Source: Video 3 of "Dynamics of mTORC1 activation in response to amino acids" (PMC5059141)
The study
The authors use live imaging of RAPTOR, a component of the nutrient-responsive kinase complex mTORC1, to follow where the complex is in cultured human cells when amino acids are removed and given back.

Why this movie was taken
It compares two ways of re-stimulating starved cells. The cells are HAP-1 (near-haploid human line) with GFP inserted at the endogenous RAPTOR gene, so the grey signal is RAPTOR-GFP; there is no other marker. Cells were starved of amino acids and growth factors for 55 min in the incubator, then imaged for 5 more min of starvation on the stage before new medium was flushed in during filming. Left panel (aa's): starvation medium with amino acids. Right panel (aa's+GFs): the same plus insulin and EGF. Widefield fluorescence, 100x objective. The printed clock runs from 0 to 32 min; frames are about 10 s apart (the interval given for similar movies, and consistent with the frame count). It is not stated whether 0 min is the start of filming or the medium change. Scale bars 10 µm.

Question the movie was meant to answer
How is RAPTOR-GFP distributed in the cells over time before and after the medium change, and does adding growth factors to the amino acids make any difference?

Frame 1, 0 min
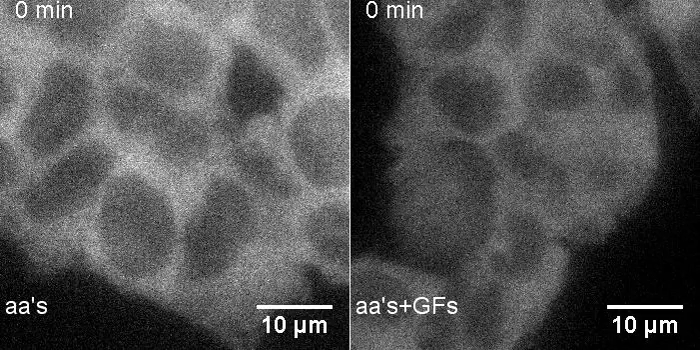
These HAP-1 cells decide whether to grow partly through mTORC1, the kinase complex in which RAPTOR recruits substrates and also docks the complex onto lysosomes. From other work, amino acids switch the Rag GTPases, held on the lysosome by Ragulator, into a state that binds RAPTOR. Insulin and EGF act through a separate arm: they restrain the TSC complex, so that Rheb stays GTP-loaded and can activate mTORC1 once it is docked. Amino acids should therefore control where RAPTOR sits, and growth factors mainly how active the complex becomes. The two panels test whether growth factors also alter the location or its timing.

At the start, the cells appear to be in the starved state, with RAPTOR dispersed. RAPTOR-GFP fills the cytoplasm as a smooth haze between the darker oval nuclei, and even the close-up shows no convincing puncta or rings that would suggest lysosomal clusters. Most RAPTOR is thus probably soluble, as expected when the Rags are inactive, although widefield blur from these packed cells could hide a small docked pool. That blur probably also adds to the faint nuclear signal. Both panels share this pattern; the dimmer cells on the growth-factor side need not contain less RAPTOR.

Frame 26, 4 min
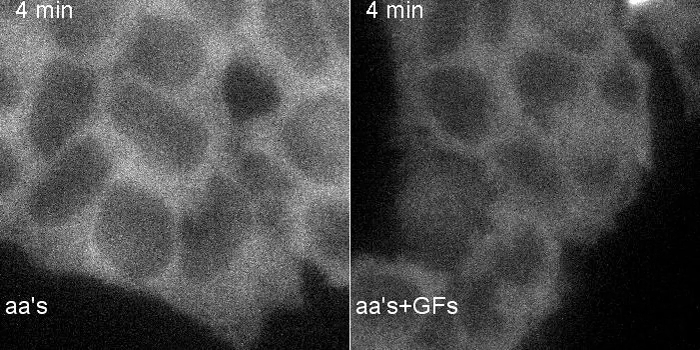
RAPTOR stays mostly dispersed in both sets of cells through 4 min, so there is no visible sign yet that amino acids have pulled mTORC1 onto lysosomes. The RAPTOR-GFP haze still fills the cytoplasm around the nuclei, with no persistent puncta. In other work, Rag-dependent recruitment takes only a few minutes once amino acids return. The cells are therefore probably still starved, which fits the clock starting with filming and the 5 min of starvation on the stage. If 0 min were instead the medium change, recruitment would have to be slow or too weak to see through the widefield blur.

The cells are otherwise active: their free margins shift and several nuclei change outline modestly, probably through cytoskeletal movement, small rotations and slight focus changes. The faint bright patch at the colony edge on the growth-factor side is more likely a thickened or folded margin than a lysosome cluster. No growth-factor effect can be inferred yet.

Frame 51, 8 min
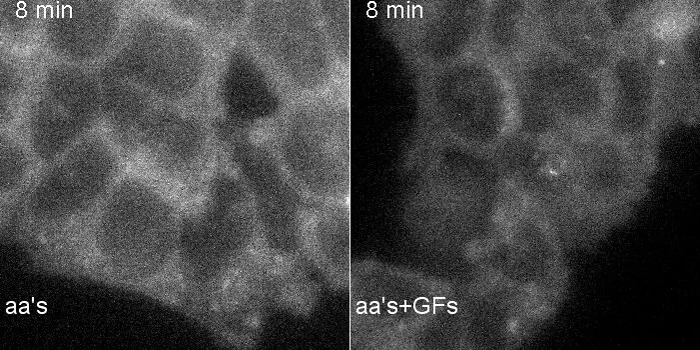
RAPTOR is now gathering at discrete sites in both sets of cells, the first sign that mTORC1 is docking onto lysosomes. The first small RAPTOR-GFP spots flicker at the margin and in the lower edge cell of the growth-factor colony at about 6.5 min. From just after 7 min puncta build up steadily in both colonies. By 8 min several spots lie in the edge cells of the amino-acid-only colony. In the growth-factor colony a bright arc, part of a ring about 2 µm across, lies beside a nucleus. The amino-acid-only cells show a smaller, fainter ring just below the dark gap at about 7.5 min, so ring-shaped carriers are not confined to growth-factor treatment.

Returning amino acids have probably switched the Rags into their RAPTOR-binding state. The clock probably starts with filming and the medium change comes near 5 min: in the same study's companion recordings, RAPTOR puncta appear at about 7 min with amino acids and do not appear when only starvation medium is added.

Most RAPTOR remains diffuse, so only a minority is visibly docked. Individual spots shift or vanish between frames, as moving lysosomes leaving the focal plane would, though without a lysosome marker their identity is inferred. Because puncta arise within about half a minute of each other with and without insulin and EGF, added growth factors seem unnecessary for recruitment.

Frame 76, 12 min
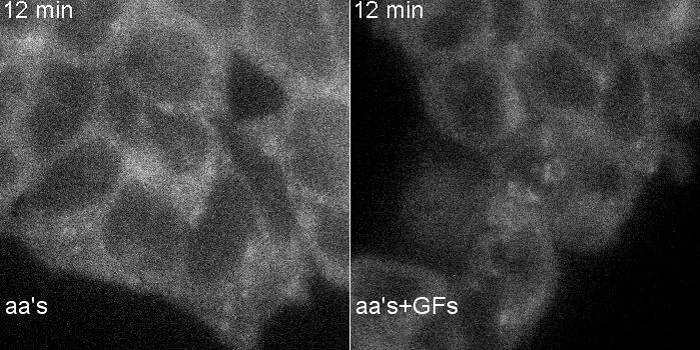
RAPTOR recruitment reaches its height and then begins to ease, so docking looks like a wave rather than a steady build-up. Between about 9 and 10.5 min, RAPTOR-GFP puncta brighten in many amino-acid-only cells, between nuclei and in the colony-edge cells, and similar clusters appear beside nuclei and in the lower edge cell with growth factors. By 12 min the contrast of the puncta has dropped by about a third in the amino-acid-only cells and by less, about 15%, with growth factors. Dimming of the haze is too small to explain this. The amino-acid-only edge cell still carries bright puncta, so the release is partial.

One growth-factor-treated cell shows RAPTOR outlining a vesicle-like structure: the bright arc of 8 min closes into a ring about 2 µm across that persists to 12 min. A ring fits docking on the outer membrane of an enlarged lysosome, or several small lysosomes packed together.

The Rags probably release part of the RAPTOR once the amino acid signal settles, perhaps as mTORC1 activation slows protein breakdown. Both conditions rise together; the fading is less complete with growth factors, but with one colony each this cannot be credited to them.

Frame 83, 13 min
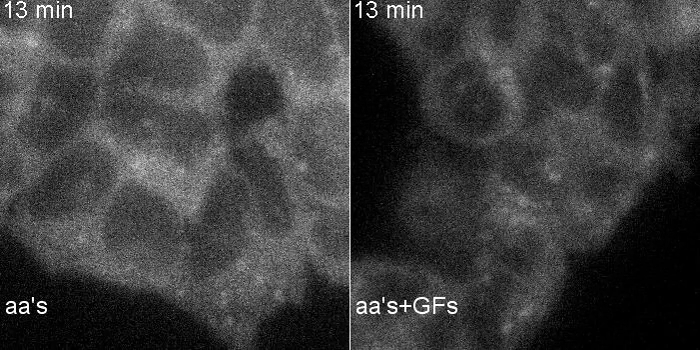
A sizeable fraction of RAPTOR stays docked in both colonies, so the fading by 12 min was not a full release. In the amino-acid-only cells, small RAPTOR-GFP puncta persist in the colony-edge cell, and fainter spots come and go between nuclei. With growth factors, a row of puncta becomes clearer beside an elongated nucleus, probably lysosomes squeezed into the thin cytoplasm there, though a membrane fold could contribute.

The ring in the growth-factor colony changes appearance from frame to frame. Its lower rim brightens into a compact spot near 13 min, the whole ring dims, and a complete, fainter ring is seen again at the end of the interval. A vesicle or lysosome cluster tilting in and out of focus explains this more easily than RAPTOR release and re-docking within tens of seconds. It does not tell one enlarged lysosome from several packed ones.

The amino-acid-only cells also reshape the dark, probably cell-free gap between them: it rounds up as neighbouring cytoplasm bulges into its lower side. This looks like ordinary motility rather than an mTORC1 response. No growth-factor effect on RAPTOR location is established.

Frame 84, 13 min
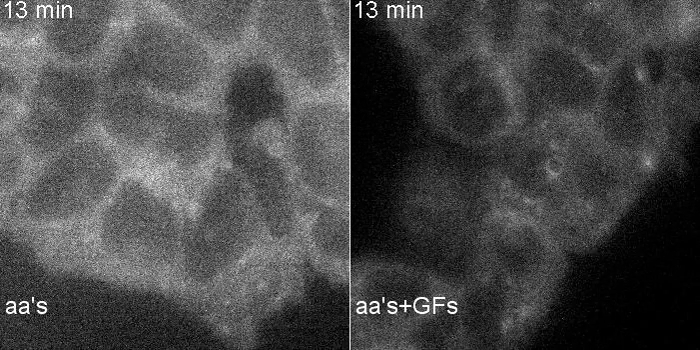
RAPTOR stays partly docked in the growth-factor colony. The RAPTOR-GFP ring is sharp again, with a bright spot on its rim, so its carrier has survived the focus changes of the past minute intact. The row beside the elongated nucleus is now mostly a compact spot next to a dark, vacuole-like hollow or cell gap, and a spot at the colony edge sharpens as others dim. Ten seconds is too short to read these changes as docking or release; lysosomes moving through the focal plane are enough.

In the amino-acid-only cells, docking cannot be judged in this frame. The cell-free area brightens as much as the cells do, so the rise is a veil of stray light rather than extra RAPTOR, and it hides weak puncta. The veil gives no reason to place the arrival of amino acids here, after the puncta had already formed. A rounded, bleb-like lobe of cytoplasm still projects into the dark gap, probably as part of the same margin movement.

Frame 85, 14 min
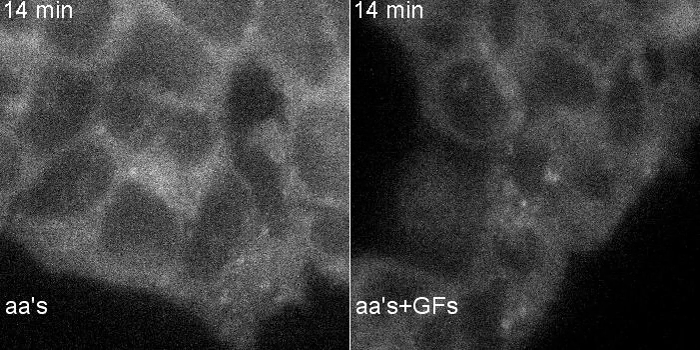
RAPTOR is again visibly docked at several sites in both colonies. With growth factors, RAPTOR-GFP puncta sharpen in the cytoplasm between nuclei and in the lower edge cell. The small ring brightens on one side into a compact spot with a faint loop still attached, and the spots at the colony margin and beside the elongated nucleus fade. This mix of gains and losses fits lysosomes moving or a shift in focal plane at least as well as new Rag-driven recruitment. A faint spot over one nucleus could be a lysosome above it.

In the amino-acid-only cells, several puncta stand out in the edge cell and one appears in the cytoplasm above a nucleus. The veil has cleared, as the darker cell-free area shows, and the puncta are no stronger than before it, so the weaker docking at 13 min was masking rather than release. Puncta without insulin and EGF still argue against a requirement for them.

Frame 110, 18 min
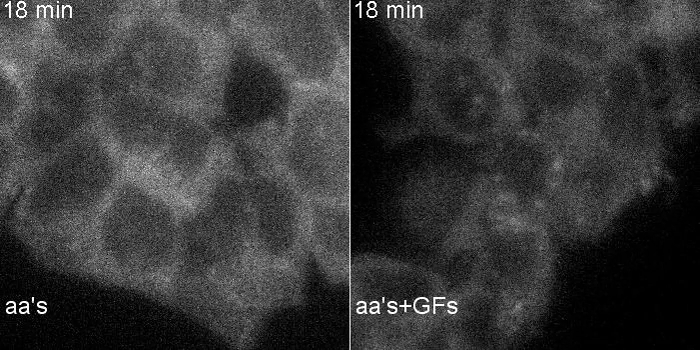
RAPTOR docking settles to roughly half its peak in the amino-acid-only cells, while more of it stays docked with growth factors until about 17 min. Without growth factors, the edge-cell RAPTOR-GFP puncta fade over 15-16 min and a few small ones come back in the same cell near 18 min; a bright crescent beside one nucleus is too diffuse to call lysosomal. The Rags may be releasing part of the RAPTOR as the amino acid signal settles.

With growth factors, punctate contrast holds near 85% of its peak to about 16.5 min and then drops to about two thirds by 18 min. The ring opens into a short chain of puncta along the neighbouring nucleus at about 15.5-16 min, as clustered lysosomes rearranging would, and clusters persist in the lower edge cell. One sharp spot holds nearly still from about 15 to 16 min, then moves about 4 µm to the colony margin in 20 s and vanishes by 17 min. That speed, about 0.2 µm/s, fits a RAPTOR-carrying lysosome driven along microtubules. Insulin and EGF might prolong docking by a few minutes, but one colony each cannot show this.

The growth-factor colony's margin becomes irregular by 17-18 min, with small bright projections. These could be growth-factor-induced ruffles, so their brightness need not mean docked RAPTOR.

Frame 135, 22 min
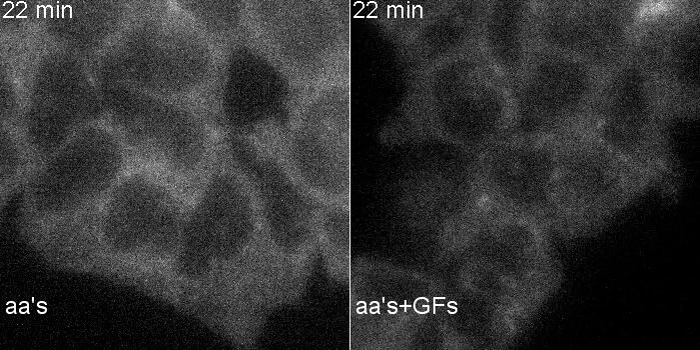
RAPTOR now loses part of its docking in the growth-factor cells too, so their stronger docking outlasts that in the amino-acid-only cells by minutes at most. The RAPTOR-GFP clusters beside the central nuclei and in the lower edge cell thin out to about 60% of the peak contrast by about 19-20 min, and then hold there. Puncta remain between the central nuclei and in the lower edge cell at 21-22 min, with one compact spot standing out between nuclei. The Rags on some lysosomes therefore probably keep RAPTOR docked while others have released it. The haze has dimmed by about two fifths, probably through bleaching, which makes the remaining puncta look weaker than they are. This weakens the earlier suggestion that insulin and EGF prolong docking.

Without growth factors, RAPTOR stays mostly diffuse, with small isolated spots, including some in the edge cell and between nuclei near 20 min. The bright crescent persists as a broad band between nuclei, which fits thicker cytoplasm better than lysosomes. Low docking need not mean inactive mTORC1, since location does not report kinase activity.

Cells around the dark gap keep moving, narrowing it near 19 min before it widens again.

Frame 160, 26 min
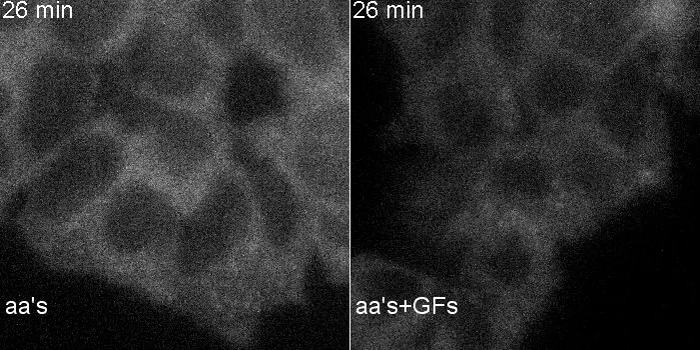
RAPTOR stays partly docked in the growth-factor cells and mostly diffuse without growth factors, so the early wave has given way to a lower, fairly steady level rather than to full release. With growth factors, the compact RAPTOR-GFP spot between nuclei weakens over 23-24 min, but small puncta keep appearing around the two central nuclei. By 26 min a cluster lies in the cytoplasm between them, and a spot sits beside the upper one. They are faint against noise because the haze has dimmed to about half, probably through bleaching, yet their contrast is still near 55-60% of the peak. A small spot also brightens at the colony margin, where ruffling is as likely as a lysosome.

The amino-acid-only cells look smoother, with only isolated weak spots. Both colonies therefore seem to reach a state in which the Rags hold a minority of RAPTOR on lysosomes with amino acids presumably still present, probably because the cells have replenished their internal pools. Any difference between the conditions is small, and the effect of insulin and EGF on kinase activity is not visible.

The amino-acid-only cells keep shifting their nuclei and reshaping the dark gap, so they remain motile while most RAPTOR is diffuse.

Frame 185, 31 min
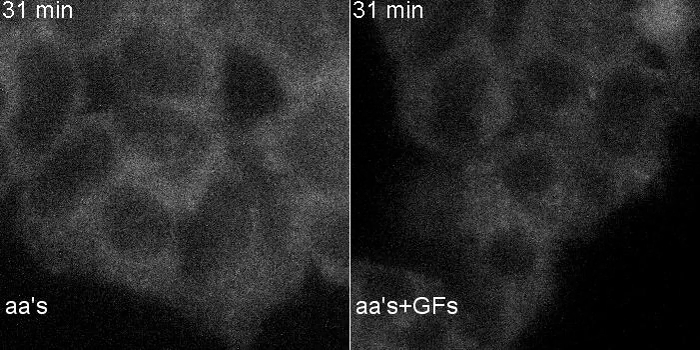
RAPTOR becomes clearly docked again in the growth-factor cells while it stays mostly diffuse without growth factors. At about 27-28 min, RAPTOR-GFP puncta line the cytoplasm between the two central nuclei, and a ring about 2 µm across appears beside the upper of them. Relative to the dimmed haze, the puncta briefly approach the contrast of the 9-11 min peak. Most then weaken by 29-31 min, but the ring remains, fainter, to the end of the interval. It could be the ring of 8-15 min back in focus, since it lies beside the same nucleus, or a different enlarged lysosome or lysosome cluster. Lysosomes gathering near the nucleus or coming into focus explain the brief rise more easily than a new wave of Rag activation, because few cells take part. A small spot also shows beside an upper nucleus at 30-31 min. The spot at the colony margin lasts until about 30 min, which makes a brief ruffle less likely than a stable fold or lysosome cluster.

Without growth factors, a soft patch between nuclei brightens at 28-29 min and spreads out again, too diffuse to be clearly lysosomal. The haze drops and the long dark nucleus below the gap blurs within about 10 s near 27.6 min, so this is a focus or illumination step rather than a change in RAPTOR, and it could hide weak puncta. The late difference between the colonies cannot be credited to growth factors.

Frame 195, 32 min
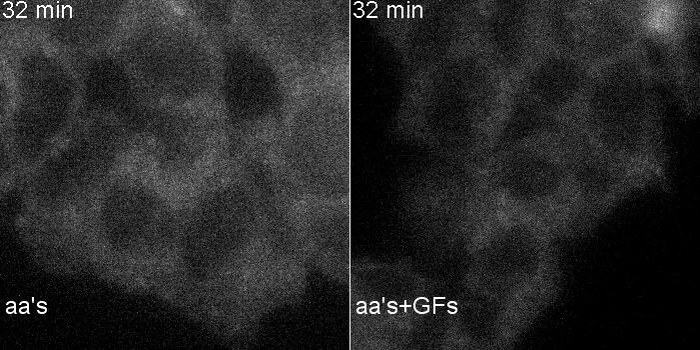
RAPTOR ends the movie mostly diffuse in both colonies, but the growth-factor cells still hold some of it on discrete structures. The faint RAPTOR-GFP ring stays beside the upper central nucleus through 32 min, and the cytoplasm between the central nuclei brightens patchily, part of it perhaps puncta. The spot beside the upper nucleus disappears, probably as a lysosome leaves focus. The colony margin brightens again at 32 min as its corner sharpens, favouring a recurring membrane fold over stably docked RAPTOR. A body at the colony's upper edge becomes brighter and more compact; it has been there since about 5 min, is too large to be a lysosome, and is probably a neighbouring rounded cell.

Without growth factors, the broad band between nuclei changes shape but never resolves into puncta, which supports thick cytoplasm as its source.

Overall, the cells dock RAPTOR in a wave, release about half of it, and keep a smaller docked pool, fitting Rag signalling that weakens but does not stop as amino acid pools recover. Insulin and EGF are not needed for visible docking; any modest prolongation remains uncertain given bleaching, blur and one colony each.

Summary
In these HAP-1 cells, amino acids are expected to switch the lysosomal Rag GTPases into a RAPTOR-binding state. Insulin and EGF should act mainly through TSC and Rheb on mTORC1 activity. Through about 6 min RAPTOR-GFP is a smooth cytoplasmic haze, consistent with starvation. The first spots flicker at about 6.5 min, and puncta build up in both colonies from just after 7 min, peaking at about 9-11 min. They are probably lysosomes recruiting mTORC1. No lysosome marker is present here, but in the study's companion recordings similar puncta overlap LAMP2 and do not form when only starvation medium is added. Most RAPTOR stays diffuse. Punctate contrast then falls to about half its peak by 15 min without growth factors and to about 60% by 19-20 min with them. A smaller docked pool remains: isolated weak spots without growth factors, and puncta and a ring near the central nuclei with them, still faintly visible at 32 min. The haze dims to about half, probably by bleaching, which makes late puncta look weaker; allowing for that, the fall after the peak is real but partial. The Rags probably release part of the RAPTOR as internal amino acid pools recover.

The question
The movie answers partly. RAPTOR is dispersed at 0 min, gathers into puncta from about 7 min in both colonies, peaks near 9-11 min and then partly disperses. The 12 and 14 min frames show puncta in both; at 22 min puncta remain near the central nuclei with growth factors, with a brief late rise at 27-28 min. Insulin and EGF are therefore not required for visible recruitment and do not obviously change its onset. Docking stays near its peak a few minutes longer with them and ends slightly higher, but one colony per condition, bleaching and unstable focus prevent attributing this to growth factors. The medium change is unmarked; if it came at the planned 5 min, recruitment takes about 2 min. Location does not report kinase activity: in fibroblasts starved of both, amino acids alone leave much TSC2 on lysosomes (PMC4754342), so similar docking could hide different activity.

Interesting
1. A growth-factor-treated cell carries a RAPTOR ring about 2 µm across from about 8 min; it loses its closed shape by about 16 min, and a ring is seen beside the same nucleus from about 27 to 32 min. A smaller ring appears in an amino-acid-only cell at about 7.5-9 min. Each could be one enlarged lysosome or several packed together. Confidence is high that the structures exist, low about their identity and about whether the early and late rings are the same. Confocal imaging with LAMP1 and a luminal dye would distinguish these.

2. Cells dock RAPTOR unevenly: puncta are conspicuous in colony-edge cells at 14 min, while many neighbours stay smooth. Edge cells might receive amino acids sooner or hold smaller pools, but thinner cytoplasm could simply reveal puncta better. Confidence is low. Volumetric imaging of many colonies, with a lysosome marker and controlled perfusion, would test this.

3. The growth-factor colony's rounded margin pulls in by 12-14 min and later forms an angular projection with bright patches. This could be ruffling driven by insulin and EGF, or ordinary motility. Confidence is moderate for the remodelling, low for its cause. Membrane and actin markers, with replicate colonies and PI3K inhibition, would test it.

